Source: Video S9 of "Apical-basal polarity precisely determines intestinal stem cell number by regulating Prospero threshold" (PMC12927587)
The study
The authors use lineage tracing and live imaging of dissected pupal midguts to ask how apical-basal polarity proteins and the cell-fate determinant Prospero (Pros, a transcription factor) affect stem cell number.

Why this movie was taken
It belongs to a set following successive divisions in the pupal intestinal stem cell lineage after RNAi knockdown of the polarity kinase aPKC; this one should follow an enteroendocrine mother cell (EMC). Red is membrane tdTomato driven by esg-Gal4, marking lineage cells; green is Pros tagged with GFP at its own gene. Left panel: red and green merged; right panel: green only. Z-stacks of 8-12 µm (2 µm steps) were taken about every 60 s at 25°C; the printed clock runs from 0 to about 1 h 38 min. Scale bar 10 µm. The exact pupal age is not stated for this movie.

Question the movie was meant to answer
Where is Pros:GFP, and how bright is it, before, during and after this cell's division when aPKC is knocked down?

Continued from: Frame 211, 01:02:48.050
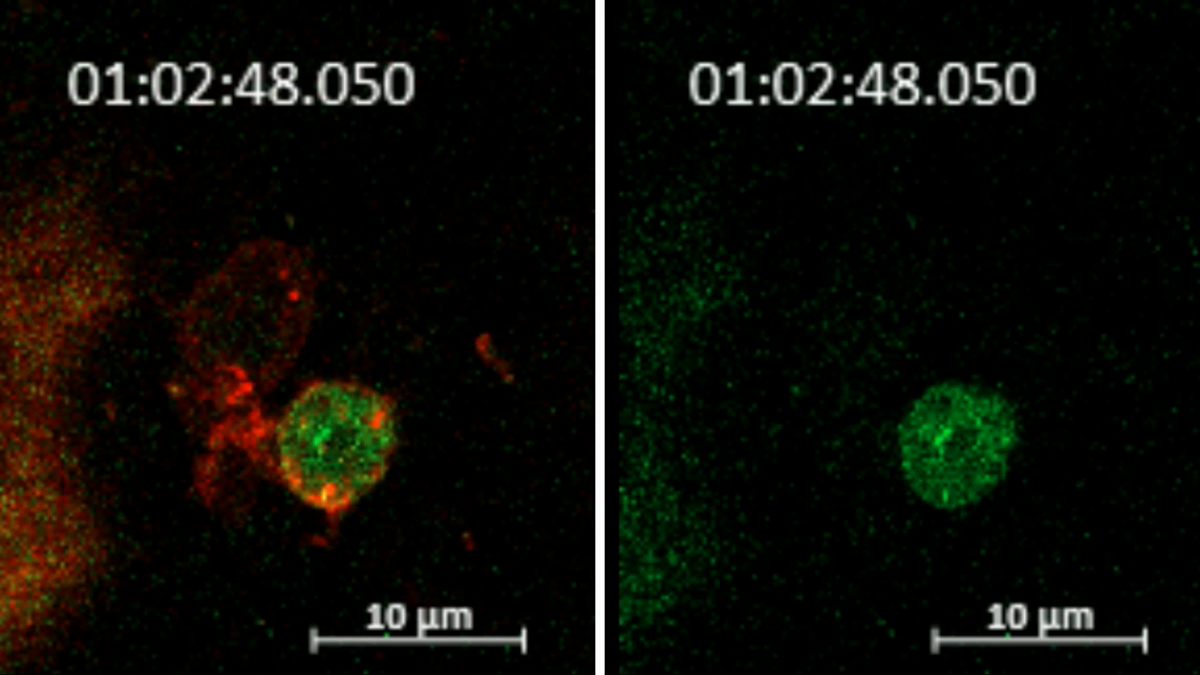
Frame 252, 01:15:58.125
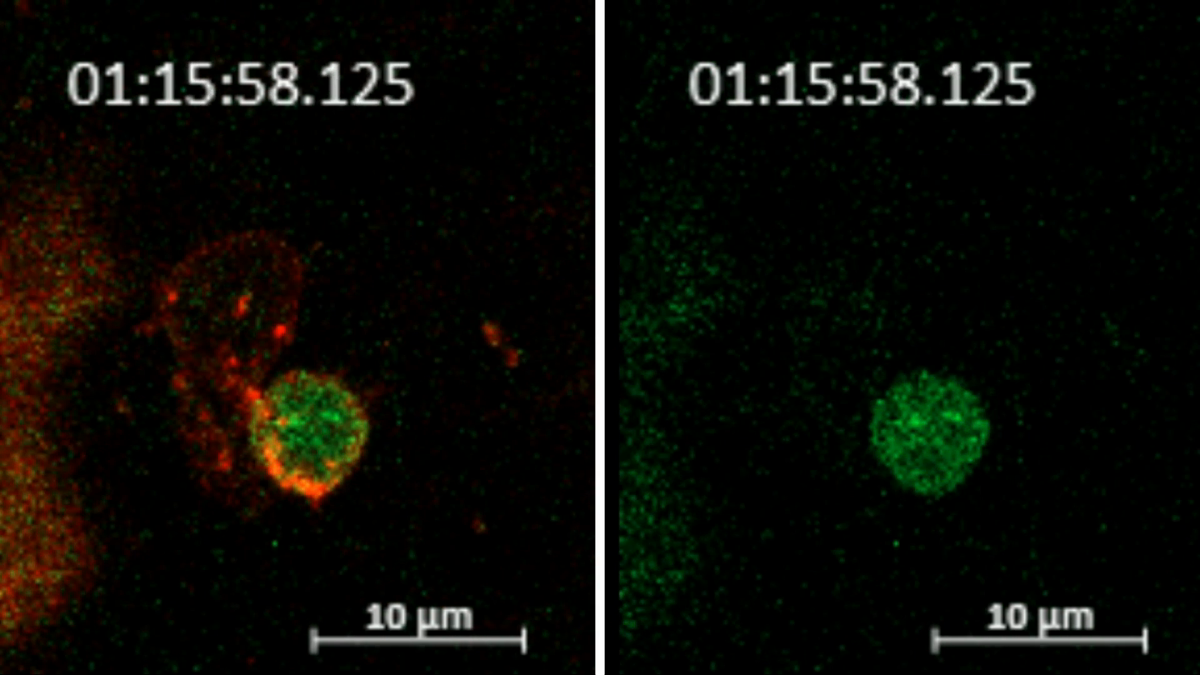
The EMC is still in mitosis, at least 17 minutes after its nuclear envelope broke down, and it has not begun to separate into daughters. It stays a sphere about 5.5 µm across with no elongation or furrow, so it is probably still in prometaphase or metaphase, with the spindle checkpoint holding back anaphase. An EMC in the study's control movie also stays round for well over 17 minutes after release, so a wait this long does not by itself point to aPKC loss.

Pros:GFP remains spread through the cell at similar brightness. One or two small foci stay near the cell's centre at nearly every time point; when both are clear they lie about 1.5–1.8 µm apart, too close together for the two poles of a metaphase spindle in a cell this size. Chromosome-bound Pros is one possibility, though their identity is unknown. tdTomato gathers along the cortex at the tail base and toward the neighbour, but Pros varies by only about a tenth around the rim and is no brighter there than inside, so this is membrane or vesicle asymmetry rather than clear Pros polarity. The tail shrinks to a small tip.

The Pros-poor neighbour rounds briefly near 66 minutes, then broadens at its neck. Its vesicles, earlier concentrated in the process, become scattered through the body and process, which still abuts the EMC.

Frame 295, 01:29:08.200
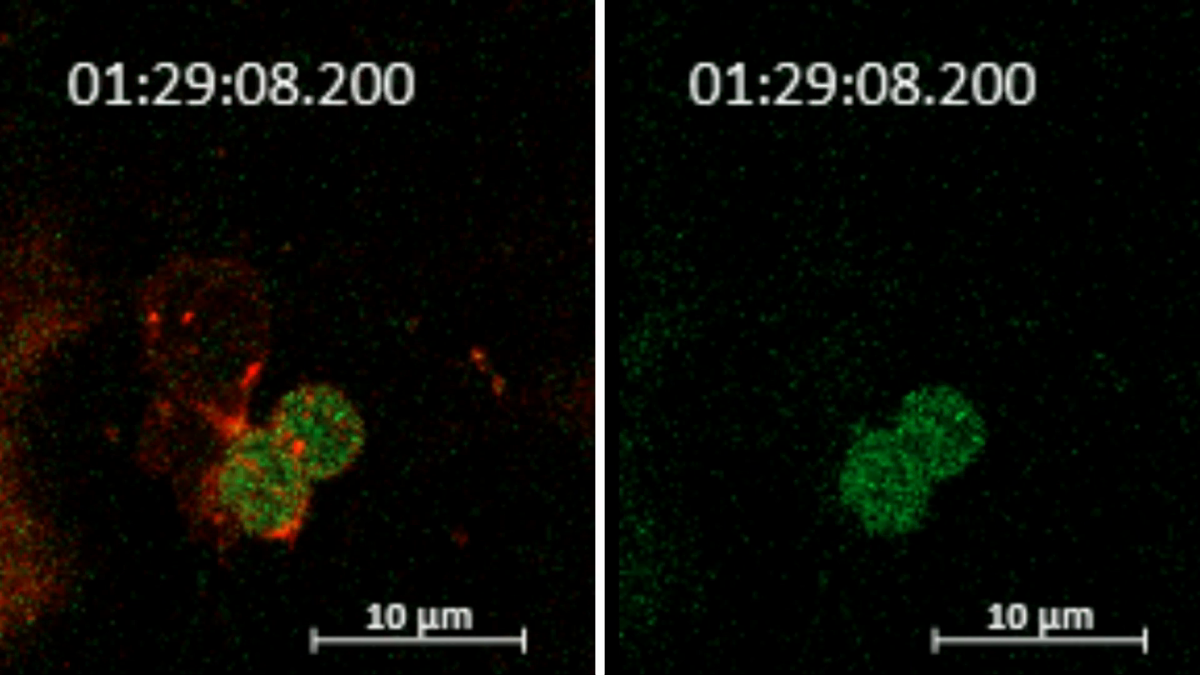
The EMC has divided, giving two daughters that both carry Pros:GFP. It stays a sphere until about 1:25, lengthens at 1:26, is furrowed by 1:27, and is two rounded cells by 1:28. Elongation and most of furrowing therefore fit within about three minutes, after some 27 minutes of mitosis following envelope breakdown. The EMC in the study's control movie takes about 24–28 minutes over the same wait, so this cell is not clearly delayed. The daughters are about 4.3 and 4.6 µm across, so the mother's volume is split almost evenly.

Pros shows no crescent before or during furrowing, and its brightness differs by about a tenth or less between the daughters, so it is probably shared passively with the cytoplasm. It has not concentrated in a nucleus in either daughter, so import has not visibly resumed. The small Pros foci last to 1:25, a single one lies toward one end of the lengthening cell at 1:26, and none is seen from 1:27, perhaps because they disperse or leave the section as anaphase begins.

The membrane is less evenly shared: the daughter on the tail side keeps the tail remnant and most of the bright tail-side tdTomato, while the neighbour's process ends near the junction of the two daughters. A tdTomato spot between the daughters could be midbody membrane or a vesicle; abscission cannot be judged.

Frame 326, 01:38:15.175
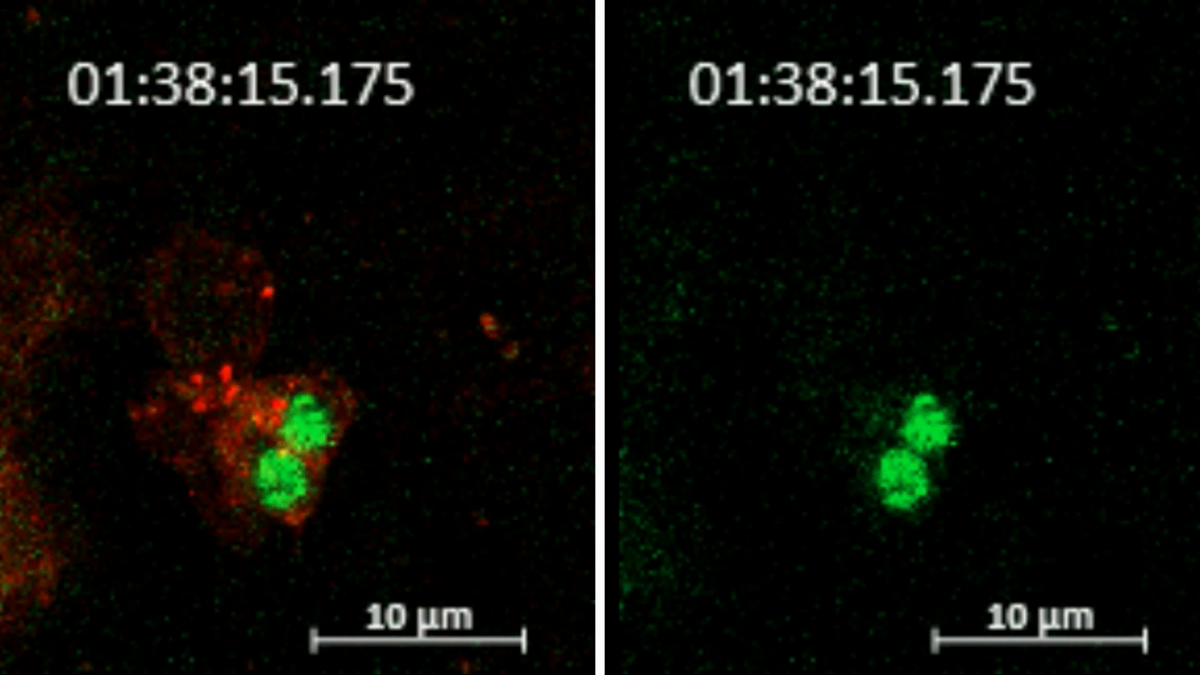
The two daughters rebuild their nuclei and take Pros:GFP back in, nearly in step. Pros is still spread through both cells at 1:32. At 1:33 the tail-side daughter already has a bright nucleus while the other is only starting, and by 1:34 both are clear, so one leads by about a minute. Over the next four minutes the cytoplasm clears while the nuclei brighten to about 2.5–3 µm across. The total Pros signal rises by no more than about a tenth meanwhile, so the exchange is mainly import through re-formed envelopes. Import becomes visible about six minutes after the furrow.

Both nuclei end within about 5% of each other in brightness, and as bright as the mother's nucleus was or slightly brighter, so Pros is retained by both daughters, as expected for an EMC making two enteroendocrine cells. With no clear crescent during mitosis, this aPKC-knockdown division is symmetric for Pros. The control EMC movie ends the same way, so knockdown made no obvious difference here.

From about 1:32 tdTomato builds up along the face between the daughters, to about twice the level of their free surface, probably new or trafficked membrane at the division boundary. The tdTomato spot that lay between them is inside one daughter by 1:30, which favours a vesicle over a midbody. The daughters also lose their spherical shape, press together and become angular as mitotic cortical tension probably relaxes. Their nuclei draw closer, from roughly 3.5 to below 3 µm apart. The neighbour stays Pros-poor: its body rounds, and tdTomato-positive vesicles gather at its neck, beside the daughters.

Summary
The EMC keeps Prospero in its nucleus, releases it when the envelope opens for mitosis, and returns it to both daughters' nuclei. For about 55 minutes the cell stays in interphase: Pros:GFP remains nuclear at steady brightness while the nucleus indents and refills and the cell keeps a pointed tail. From about 54 minutes it shortens and rounds. Between 56:43 and 58:45 the envelope breaks down, and Pros spreads through a sphere about 5.5 µm across at half its nuclear brightness, while its summed signal hardly changes, as expected from dilution.

The cell stays round until about 1:25, probably in prometaphase or metaphase. It lengthens at 1:26, is furrowed by 1:27 and is two similar-sized cells by 1:28. Pros is still diffuse at 1:32, then refills one nucleus from 1:33 and the other about a minute later as import resumes. By 1:38 the daughters are angular and pressed together, with tdTomato built up along the face between them. The neighbouring lineage cell stays nearly Pros-negative, but its process reaches the EMC at about 30 minutes and remains apposed to it through division.

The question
Before division, Pros:GFP is bright and nuclear (0 to about 54 minutes; frames at 0, 21:16 and 43:33). During mitosis it is about half as bright and mostly cytoplasmic, with small internal foci; the rim is no brighter than the interior and nearly even around the cell, so there is no clear cortical crescent (1:02:48, and up to furrowing at 1:27). Afterwards both daughters inherit it, and by 1:38:15 their nuclei match within about 5% and are as bright as the mother's nucleus or slightly brighter.

The movie therefore answers clearly where Pros goes in this cell, and shows a symmetric outcome. The control EMC movie of the same study behaves alike: Pros is nuclear, then diffuse and dimmer with small foci, then equal in two daughters. So aPKC knockdown made no obvious difference to Pros in this division, whereas a stem cell division filmed in the same study shows a strong cortical crescent. The limits are one cell per condition, a knockdown that is not visible, and possible weak or out-of-plane crescents.

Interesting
First, the neighbour's process stays against the EMC from about 30 minutes onward, including through mitosis. In the control movie a Pros-poor neighbour also stays pressed against the EMC, so contact is not special to the knockdown. It could carry a signal such as Notch, or be simple adhesion. Persistent apposition is fairly certain; function is a guess. Two-colour membrane labels, a Notch reporter and laser cutting of the process would test it.

Second, the cell waits about 27 minutes between envelope breakdown and elongation. The control EMC waits about 24–28 minutes, so aPKC loss is an unlikely cause. The EMC in the mira-knockdown movie waits only about 14 minutes, so timing varies between cells or conditions. Slow spindle assembly, imaging stress or normal EMC timing could explain the long wait. Tubulin and histone markers in several cells, with lower light doses, would separate these.

Third, one or two small Pros foci stay near the centre of the mitotic cell until 1:25–1:26 and are gone by 1:27. The control EMC has similar foci, so they do not depend on the knockdown. Other work reports that Prospero is chromatin-bound in neural precursors and is implanted on mitotic chromosomes by phase separation (Liu et al. 2020, cited in PMC9359583), so these could be chromosome-bound Pros or condensates. That the foci exist is fairly certain; what they are is a guess. Histone-RFP imaging and photobleaching would test it.

